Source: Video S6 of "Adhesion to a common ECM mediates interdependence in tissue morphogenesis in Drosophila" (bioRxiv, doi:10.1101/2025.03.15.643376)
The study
The authors film the embryonic tracheal (respiratory) system while its two main tubes, the dorsal trunks, move from the sides of the embryo towards the back. At the same stages the epidermis closes over the back (dorsal closure). They ask how trunk cells and their neighbours behave and whether the two movements are related.

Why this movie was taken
It shows dorsal trunk cells in a living embryo overexpressing Dad in the tracheal system (btl-gal4). Dad is an inhibitory SMAD that blocks Dpp signalling; in earlier work this prevented dorsal branches from forming. The companion movies show trunks without Dad. The single greyscale channel is most likely CD4::mIFP, a membrane-targeted infrared fluorescent protein driven by btl-gal4, outlining tracheal cells; the epidermis is not labelled. One panel. The printed clock runs from 0 to 73 min; scale bar 10 µm. The microscope (probably confocal), frame interval and orientation are not stated for this movie.

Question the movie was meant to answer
In an embryo with tracheal Dad overexpression, what do the shapes and edges of the dorsal trunk cells look like over time?

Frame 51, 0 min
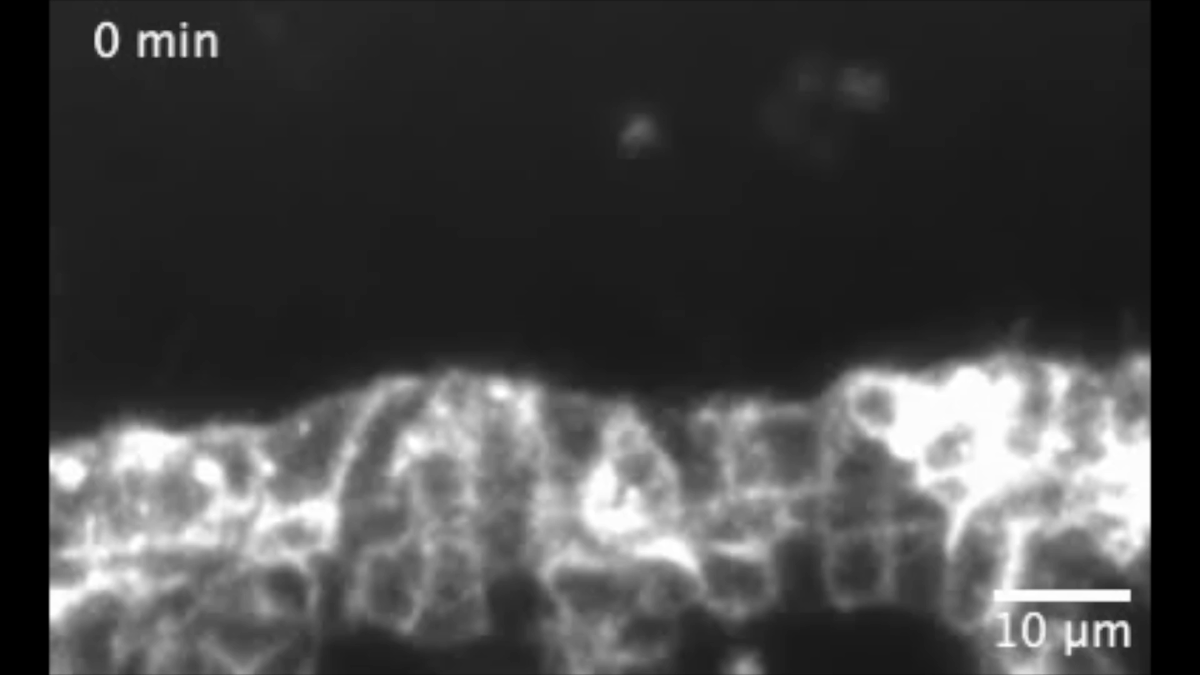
The dorsal trunk is an epithelial tube running the length of the embryo's side, built by tracheal cells from successive segments that join end to end, with their apical surfaces facing a shared lumen. Normally, Dpp from the dorsal epidermis instructs some tracheal cells to migrate out as dorsal branches, led by tip cells extending filopodia under FGF (Branchless) guidance. Dad blocks the response to Dpp inside the tracheal cells, so the experiment asks how trunk cells shape their edges, and whether they still advance toward the back, when branches should not be there to pull on them.

At the start the trunk is already a continuous band of closely packed cells. The membrane marker outlines cells on both sides of roughly lengthwise lines that are probably the apical, lumen-facing membranes. No branch stalk leaves the free edge, which is probably the dorsal one, as expected if Dad is working. That edge is not inert: a few faint, micrometre-scale spikes project from it near the brightest cell group, suggesting trunk cells make protrusions of their own. The much stronger signal there probably reflects uneven reporter expression or overlapping cells, and it hides most boundaries, although one cell at its end still shows a clear outline around a dark interior. About 20 µm beyond the edge lie a compact bright body and a dimmer cluster, probably tracheal debris or labelled material inside other cells. One frame cannot show whether the trunk is moving.

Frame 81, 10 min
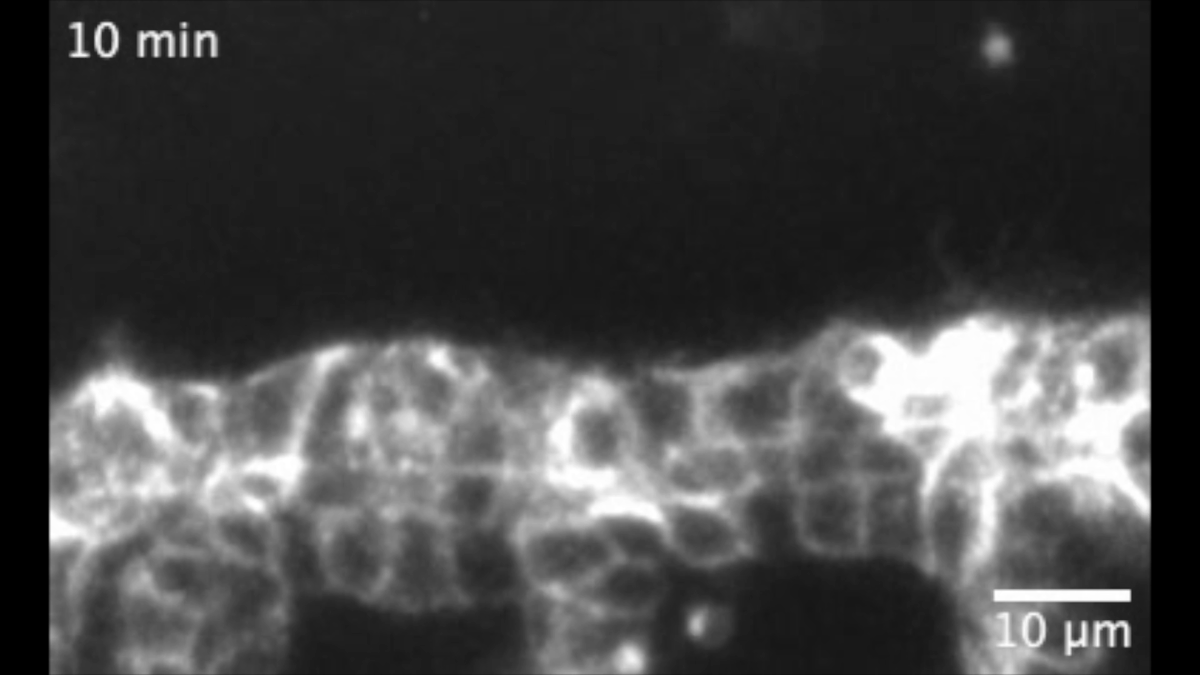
The trunk advances toward the probable dorsal side as one sheet while its leading edge becomes more protrusive. Over 10 min both its free edge and its opposite border shift by roughly 2.5–4 µm, with neighbouring cells keeping their places, so the tube is being carried rather than stretched by a few leading cells. It also slides a few micrometres lengthwise, and with no epidermis labelled, embryo or stage drift could account for part of the movement.

Two places on the edge become active. The brightest cell group extends a fan of fine filopodia, some now about 6 µm long. Near the other end, a flat cell group rounds into a dome, and a tuft forms at its crest from about 7 min. These are probably actin-driven, perhaps still responding to FGF, since Dad blocks Dpp signalling but not necessarily FGF signalling. No stalk follows either tuft, which supports the view that trunk cells can protrude without making a dorsal branch. Whether the filopodia pull on anything remains open.

The bright body beyond the dorsal edge travels about 27 µm along the embryo, opposite to the trunk's own slide, dipping to within about 10 µm of the trunk at 5–6 min before moving away again. Drift cannot explain that path; it is probably debris carried by an otherwise unlabelled macrophage.

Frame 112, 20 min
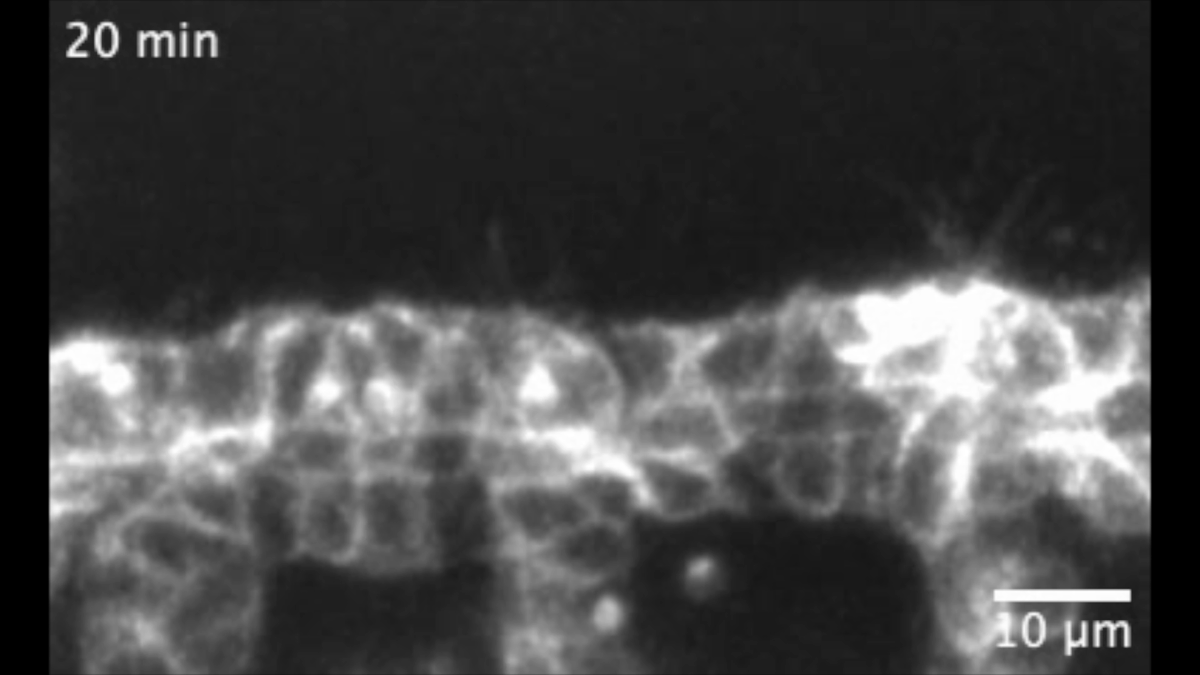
The trunk keeps moving toward the probable dorsal side as a coherent tube, while particular sites on its edge keep protruding. Both borders and the lengthwise, probably apical membranes advance about 3 µm, with little change in tube width. A small bright body beneath the trunk moves roughly with it, so the trunk may be carried by surrounding tissue, though drift remains possible.

The brightest cell group maintains its fan, with filopodia now reaching roughly 8 µm. The domed group near the other end flattens by about 16 min, but its crest still carries a thin, faint filopodium until about 18 min. In mid-trunk one filopodium appears at about 16 min, and a second stands a few micrometres away by 20 min. Individual filopodia therefore come and go, probably through local actin assembly and disassembly, while the fan site itself persists; no group becomes a branch stalk. On the opposite border, one cell rounds its basal end within minutes, perhaps reflecting altered tension or neighbour contact, though a small focal shift could contribute.

The travelling body dorsal to the trunk continues along the embryo until about 16–17 min and then leaves view, still moving independently of the tube.

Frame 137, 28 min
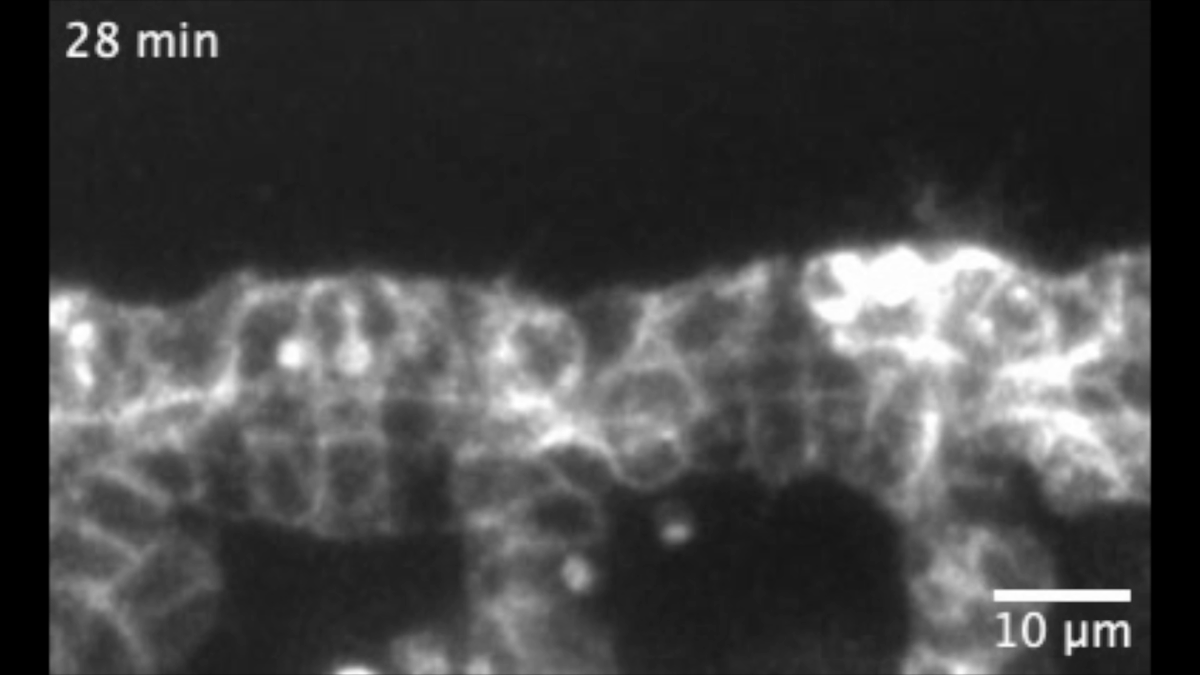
The trunk continues toward the probable dorsal side as one tube, advancing another 2.5–3 µm while its cells keep their neighbours. Columns of tracheal cells join its opposite border at regular intervals. They are probably transverse connectives, which supports calling the free edge dorsal. Two bright bodies beneath the trunk move about as far as it does, and all jump together lengthwise between 25 and 27 min. The lengthwise part is therefore probably whole-embryo or stage movement, and drift may also inflate the dorsal advance.

Protrusions keep turning over at set places. A mid-trunk cell group extends a thin filopodium of about 5 µm by 24 min and has withdrawn it to a stub by 28 min. The brightest group keeps its fan, but its filopodia shorten from about 8 to 5 µm. Both sites lie within about 4 µm of the point opposite a connective, roughly 30 µm apart, so they recur once per segment. That is probably near where a dorsal branch would normally leave the trunk, which suggests that segmental position, rather than chance, decides which cells protrude. The trunk's advance does not slow noticeably, so longer filopodia do not seem to be required, though this does not exclude traction. No branch stalk forms. The basal end that rounded earlier is fading, making a focal shift a likelier explanation for that change.

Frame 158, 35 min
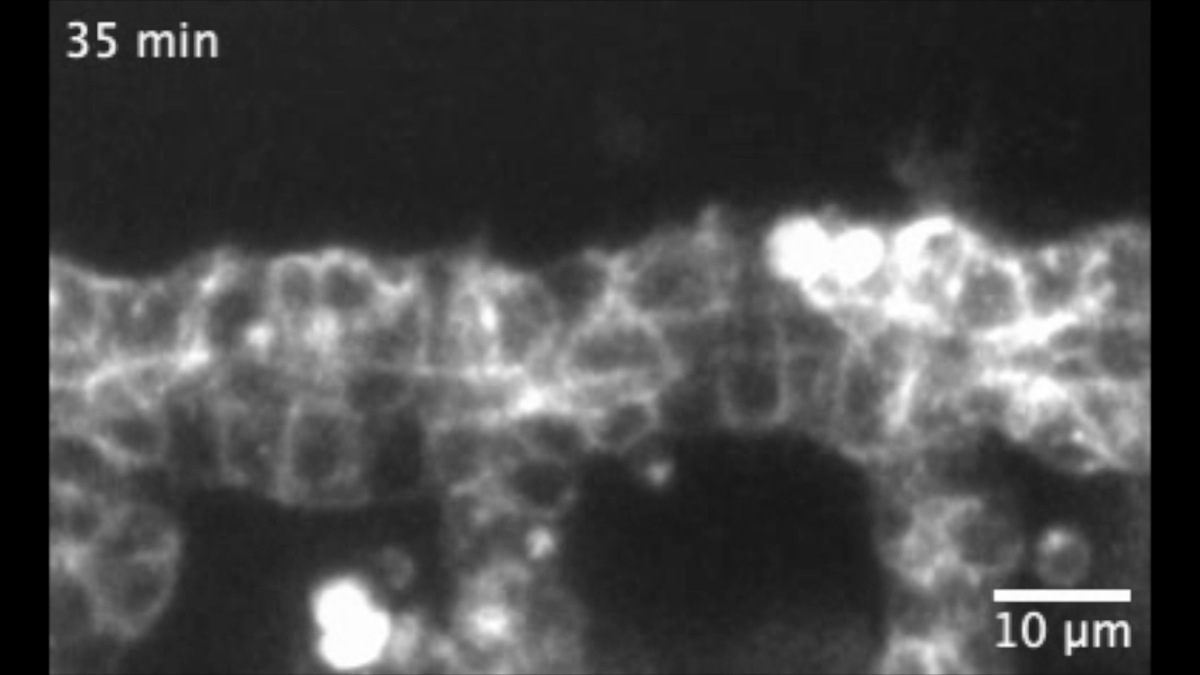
Part of the brightest cell group is compacting into round bodies. The outer one comes from a cell that until 28 min showed a membrane outline around a dark interior; between 28 and 30 min that interior fills with signal and the cell becomes a smooth, almost spherical body. A second forms from the adjoining bright mass, beside an arch-shaped cell. This could be apoptotic rounding and condensation, or mitotic rounding, or partly a focal shift to the top of the cell. No division or nuclear breakup is visible, and signal saturation may exaggerate the smoothness. The filopodial fan persists above the arched cell rather than the round bodies, so the protrusive cell is probably distinct from those rounding up.

A vesicle-like body about 4 µm across, with a bright cap, appears at the trunk's ventral border at about 30 min and then moves away ventrally. A much larger, saturated body comes into view ventral to the trunk from about 29 min. Both may be shed tracheal material, perhaps inside macrophages, although cells passing through focus are also possible.

The trunk still advances by roughly 2–3 µm as a connected tube, with a marked step after 33 min. Bodies beneath it shift too, so tissue or stage movement still contributes. A short pointed crest forms on the neighbouring dorsal edge, but no branch stalk follows.

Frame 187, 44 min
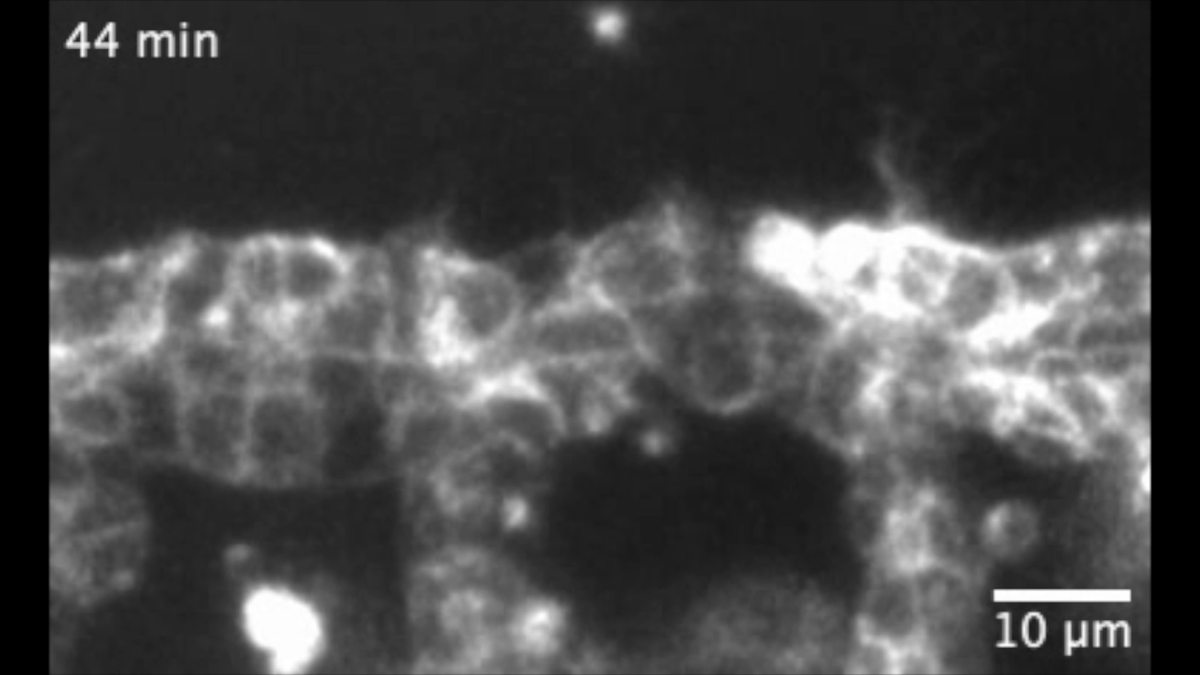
The trunk's dorsal advance stalls until about 42 min, and unevenly: the stretch with the protrusive cell slips back ventrally by nearly 1 µm while the other end still gains a fraction of a micrometre. Between 42 and 44 min the whole tube then steps dorsally by about 1 µm. It also slides lengthwise with the connectives, about 3 µm at one end but only about 1 µm at the protrusive end. The uniform step is probably largely embryo or stage movement, and the uneven slip suggests slight rotation or stretching, so dorsal progress from the trunk's own migration is small here.

The protrusive cell reorganises its edge. Its fan splays widely, then gathers by 44 min into a thin, forked projection about 6–7 µm long, perhaps as filopodia share a base or are selectively stabilised. No cell body follows, so it is not a dorsal branch. The mid-trunk site raises a short spike from about 40 min, and the crest beside the outer round body stays pointed.

The two round bodies persist, attached to the trunk, without dividing. The embryonic trachea is built after cell divisions have ended (PMC4718809), so mitosis becomes less likely; a dying or extruding cell remains possible. A ventral cell's basal side becomes broader and rounder, possibly through a focal change. A 2-µm bright body dorsal to the trunk may be debris carried by a macrophage.

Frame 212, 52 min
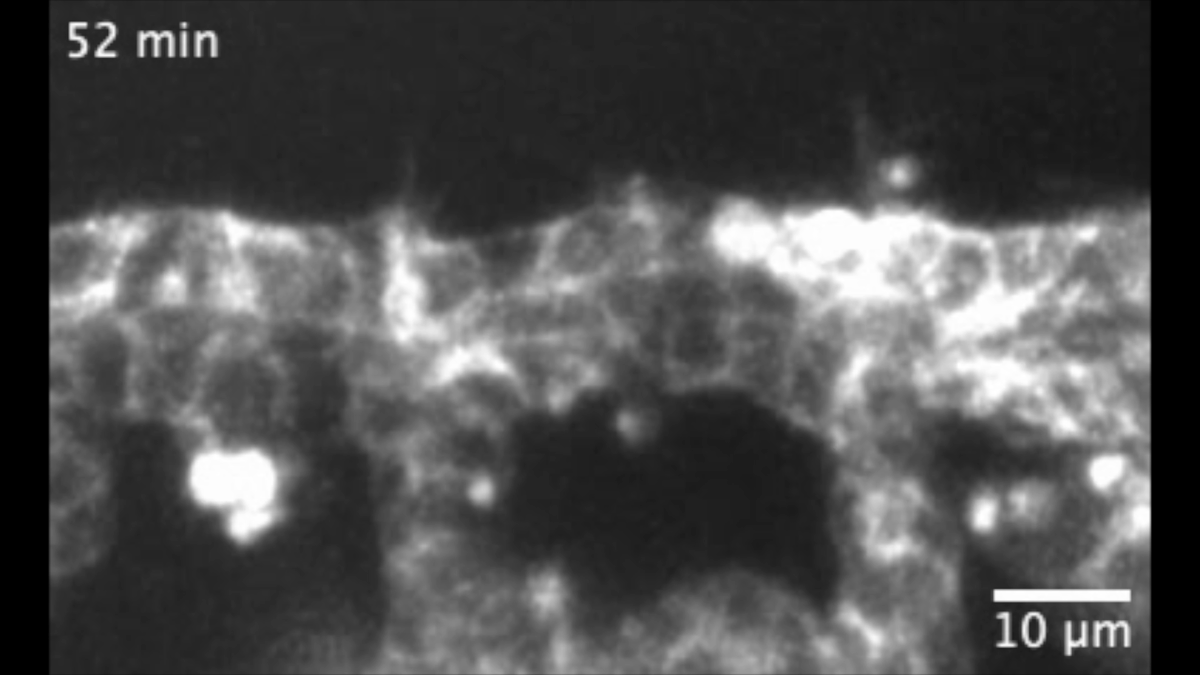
Bright bodies, probably tracheal debris carried by macrophages, travel independently of the trunk. The large ventral one covers about 10 µm dorsally, at roughly 2 µm/min until 48 min, then slows on reaching the trunk's basal side. The basal outline there becomes notched, perhaps through contact, though a focal shift could do the same. The small dorsal body crosses some 24 µm to the protrusive group. Drift cannot explain two separate paths, and unlabelled macrophages would show only what they had engulfed. Such bodies are therefore weak markers of surrounding-tissue movement.

The trunk itself advances only about 1–2 µm, with the protrusive stretch gaining nothing until 49 min, and slides lengthwise, again partly embryo or stage movement. The forked projection there thins to a faint filopodium of roughly 7–8 µm, and a mid-trunk spike of about 4 µm is out at 52 min. Both again stand opposite connectives, about 34 µm apart, so the same segmental sites remain protrusive even as single filopodia change. Neither recruits a stalk. The two round bodies persist undivided, but their centres move from about 5 to nearly 7 µm apart, so the outer one is parting from its neighbour or is carried with a stretching edge. If they are dying cells, they have not yet been cleared.

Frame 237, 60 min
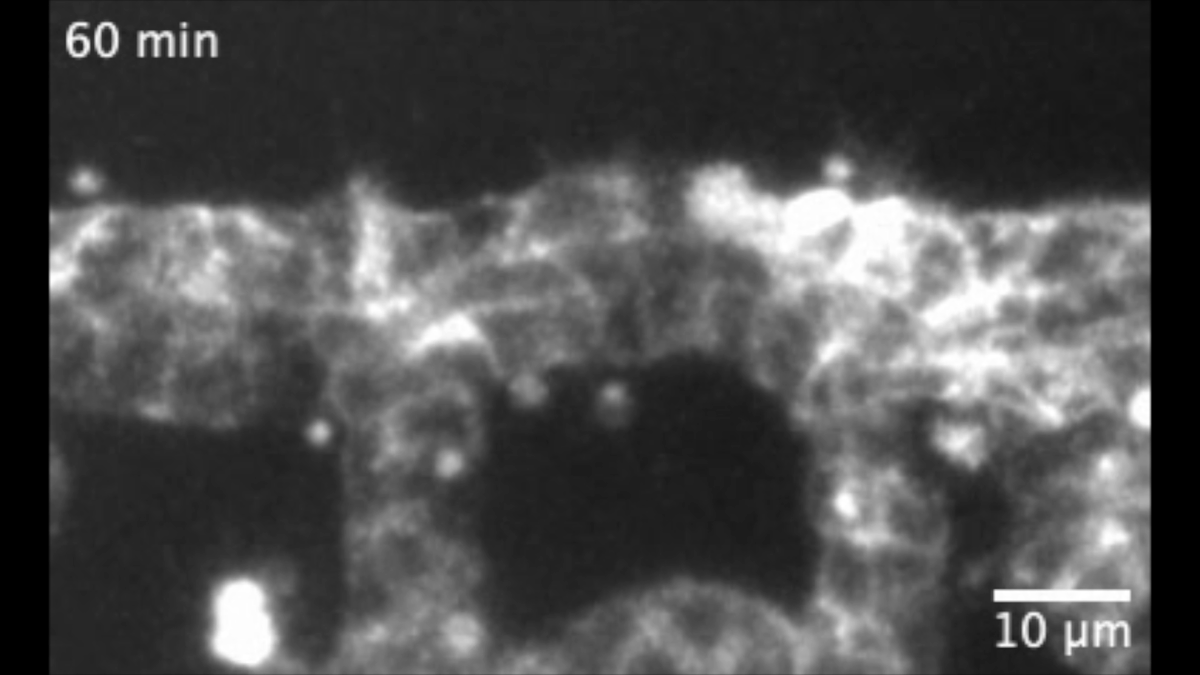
The middle of the trunk, between two connectives, advances dorsally by about 2-2.5 µm, fastest after 57 min, while the neighbouring stretches move 1 µm or less. Uniform drift cannot explain this difference, so the tube is probably bending locally, although a focal change could contribute. The whole trunk also slides about 2 µm lengthwise, mostly after 57 min and probably with the embryo or stage.

The large bright body reverses, travelling about 10 µm ventrally and slowing after 56 min, as expected of cargo in a roaming macrophage. The notched basal border it leaves soon flattens, consistent with contact having shaped it, though focus remains an alternative.

The protrusive cell spreads several fine filopodia around 54 min, then shortens them to a few micrometres by 60 min. The mid-trunk spike shrinks to a blunt tip, and no stalk forms. The middle therefore advances without sustained long filopodia. The outer round body dims, perhaps leaving focus, with no visible division or clearance.

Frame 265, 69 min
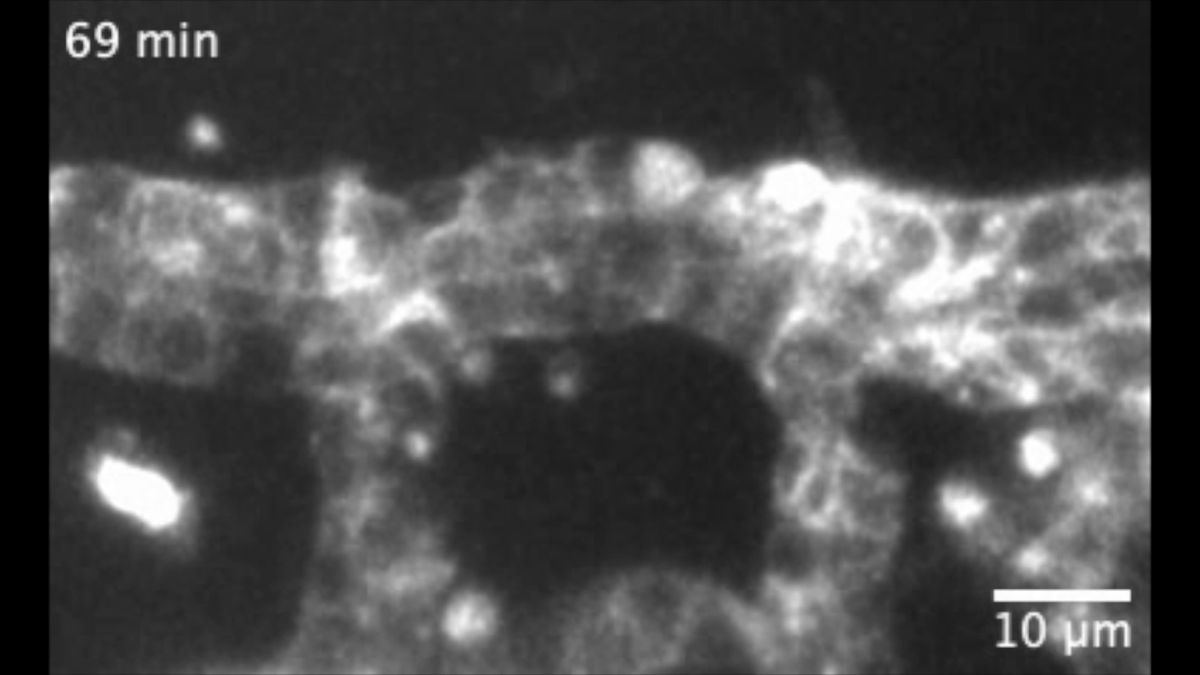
The whole visible trunk is moving dorsally again, mostly after 63 min. The middle, which had moved ahead, and the stretches beside it all advance about 1.5–2 µm, so the local bend neither grows nor clearly disappears. The basal border between the two connectives rises a little more, about 2–2.5 µm, whereas the domed tracheal cell ventral to the trunk rises only about 1 µm, widening the space between them. The trunk may therefore be gaining ground on more ventral tissue, although focus could contribute; the 2–3 µm lengthwise slide is shared with the connectives and is probably drift.

The protrusive cell replaces its short filopodia with one faint, tapering projection about 6–7 µm long, still at the same place and without a following cell body or branch stalk. The outer round body becomes a sharper sphere and its spacing from the inner one grows by about 2 µm, consistent with extrusion or death, though neither is established.

The large bright body turns back dorsally, moving fastest around 64–66 min, then stops short of the trunk, whose basal border stays smooth.

